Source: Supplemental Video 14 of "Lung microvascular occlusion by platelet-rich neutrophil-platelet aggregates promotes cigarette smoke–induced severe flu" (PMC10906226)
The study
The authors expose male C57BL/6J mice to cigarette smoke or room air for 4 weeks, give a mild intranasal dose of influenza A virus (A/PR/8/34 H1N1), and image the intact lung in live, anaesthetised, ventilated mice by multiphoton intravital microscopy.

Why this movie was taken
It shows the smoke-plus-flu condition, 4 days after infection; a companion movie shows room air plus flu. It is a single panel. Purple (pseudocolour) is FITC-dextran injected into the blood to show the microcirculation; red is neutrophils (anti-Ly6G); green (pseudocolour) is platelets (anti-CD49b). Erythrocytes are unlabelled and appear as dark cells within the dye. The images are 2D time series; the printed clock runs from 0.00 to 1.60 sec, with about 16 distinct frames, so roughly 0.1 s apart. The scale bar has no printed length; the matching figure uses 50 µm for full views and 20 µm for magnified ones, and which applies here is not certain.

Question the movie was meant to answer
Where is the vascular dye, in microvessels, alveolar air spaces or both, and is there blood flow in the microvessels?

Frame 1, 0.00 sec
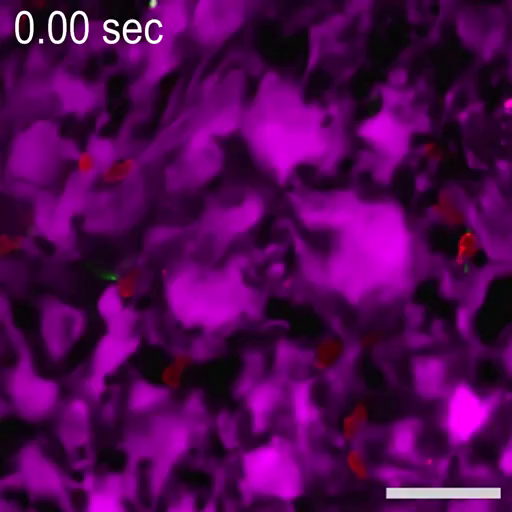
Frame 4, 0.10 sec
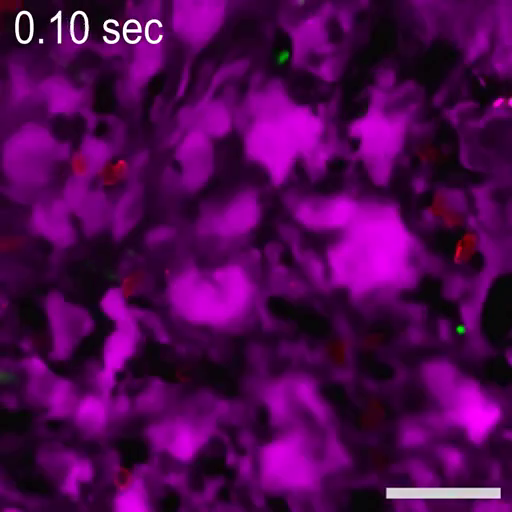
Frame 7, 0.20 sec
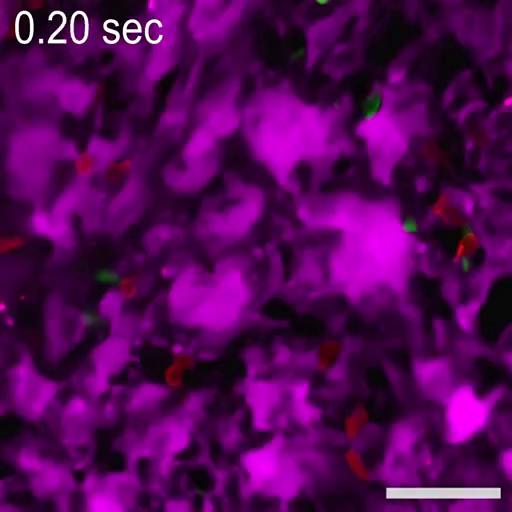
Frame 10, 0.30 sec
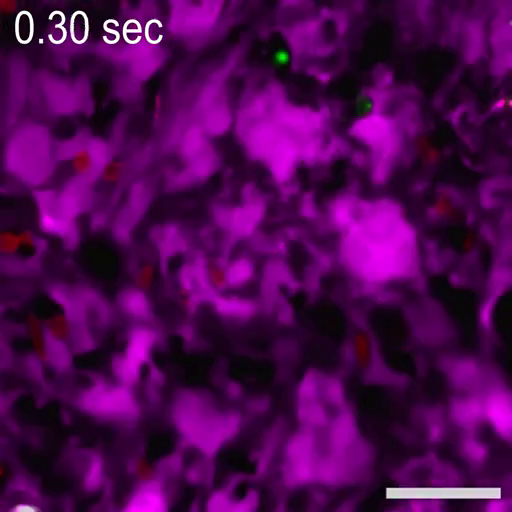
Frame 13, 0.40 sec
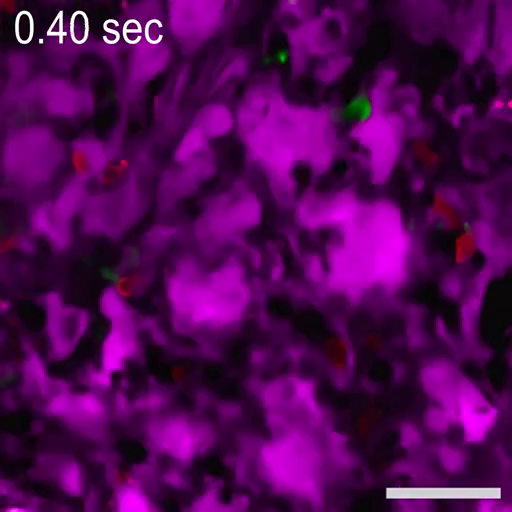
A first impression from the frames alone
One small vessel probably still carries fast blood inside flooded lung, and its streak geometry may encode flow direction. Seen: thin dark and bright streaks parallel to the band are redrawn in every image, including at matched depth (0.50, 1.20 and 1.40 sec; 0.80 and 1.00 sec), while pools and neutrophils beside it persist. Known: a cell moving during a raster scan is stretched if it travels with the slow scan and compressed if it travels against it. Inference: long streaks suggest quick erythrocytes with a component along the slow scan, so flow can persist next to alveoli that exchange no gas, which would act as a shunt. Slight refocusing of aligned fibres or septa is the main alternative.

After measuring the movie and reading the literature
Probable blood flow beside leaked-dye lung pools
In one field of a smoke-exposed, flu-infected mouse lung, one band about 15–20 µm wide keeps changing its fine streaks while all ten still regions measured beside it change less, so it is probably a vessel still carrying blood in a view the paper uses to illustrate stopped flow; the streaks cannot tell us direction, speed or whether the blood bypasses gas exchange.

What cannot be tested comes first. The file has no circulation-stopped control, no labelled erythrocytes, no collagen signal and no second scan direction. No labelled cell was seen travelling along the band. Flow is therefore inferred from texture, in one band of one field.

The lung of a smoke-exposed, flu-infected mouse shows pools of leaked dye, still neutrophils and one dim band with fine parallel streaks. The movie holds only 15 distinct images, each shown about three times and then looped, while the clock counts on to 4.17 s; times are playback times. Breathing moves the tissue between three depth states, so I compared images within a state after aligning coarse structure (34 pairs, not independent).

The band's fine texture correlates at 0.27 (range -0.00 to 0.70). All ten control regions are higher, eight at 0.63–0.79 and two, with less texture, at 0.48–0.49. In the 12 best-matched pairs the band is below the dark corridor 12 times of 12, and exceeds 0.50 once. A repeated image gives 0.97, so compression is not the cause. An extra ±8 px shift gives only 0.33. A map without chosen regions picks the band as its largest changing patch, but flags about 10% of textured area in all, including pool edges, so the map alone does not prove flow. In the room-air-plus-flu companion it traces an evident branching vessel. Refocused fibres should recur at matched depth and mostly do not. I put flow at about 0.85. If the bar is 50 µm the band is some 17 µm wide, too wide for a capillary (inference).

Direction is not supported. A cell moving with the scan is lengthened (PMC6610068), but the paper names two scanners of very different speed, scan direction is unstated and smoothing was applied. Shunt is untested: nothing measures gas exchange, and a vessel can cross injured lung without serving the air spaces beside it.

The paper uses this field (Figure 5B) to say flooded alveoli are surrounded by ischaemic microvessels, judged by missing dye. Its inset clips only the band's lower end, and the corridor there is stable. The movie does not overturn the inset; it suggests that the wider field is not wholly without flow. The other smoke-plus-flu movie tested, Video 15, cannot confirm this because its still tissue fails the test.

Lung flow seen by intravital microscopy is established (PMC7145899). What remains new is one probable flowing vessel in one published field, a modest qualification.

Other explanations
1) Refocusing of aligned septa, collagen or wall folds with breathing: should recur at matched depth; in 25/31 and 16/43 it does not (0.01, 0.09) while most neighbours persist. A thin, steeply layered structure could still do this, and pair 1/7 (0.51) and the 0.70 maximum leave room; about 0.10. 2) Compression or noise: rejected, repeat pair 0.97. 3) Registration error on fine lines: not the sole cause, ±8 px shift gives 0.33. 4) Scan or motion smear inside one image: should also hit neighbours at the same height; about 0.05. 5) Streak length encodes direction by slow-scan stretching: untestable here. The physics is known (PMC6610068), but Methods give about 15 or about 2 frames/s scanners, scan direction is unstated, the clock is playback time, and smoothing was applied.

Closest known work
Nearest opened: PMC10906226 (source), same field, reports ischaemia; what is left as new is only that one vessel in that field probably still flows. PMC7145899 (opened, passages): review in which intravital imaging of lung erythrocyte flow and of arterioles and venules 20–50 µm wide is established; differs in not covering this model or this vessel. PMC6610068 (opened, passages): erythrocytes look longer when scanned along flow and shorter against it; differs in using line scans in brain at known scan speed. PMC12077900 (opened, passages; abstract): reduced lung capillary flow from retained neutrophils without substantial oedema. PMC10916277 and PMC8632260: abstracts only.

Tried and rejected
Platelets or neutrophils travelling along the band: none seen; the red fleck on its left edge recurs near one place. Breathing-period fit to the 15 images: best R2 0.33, below the shuffled median 0.43, so timing cannot be recovered. Whole-field variance: dominated by lower-field breathing motion. A 106-pair full-resolution run returned nothing and was redone. A coarser filter gave the same order but smaller gaps (band 0.40, 0.46, 0.36 in states I, II, III; controls 0.53–0.90). Video 15: test unsafe. Direction from streak shape: abandoned.

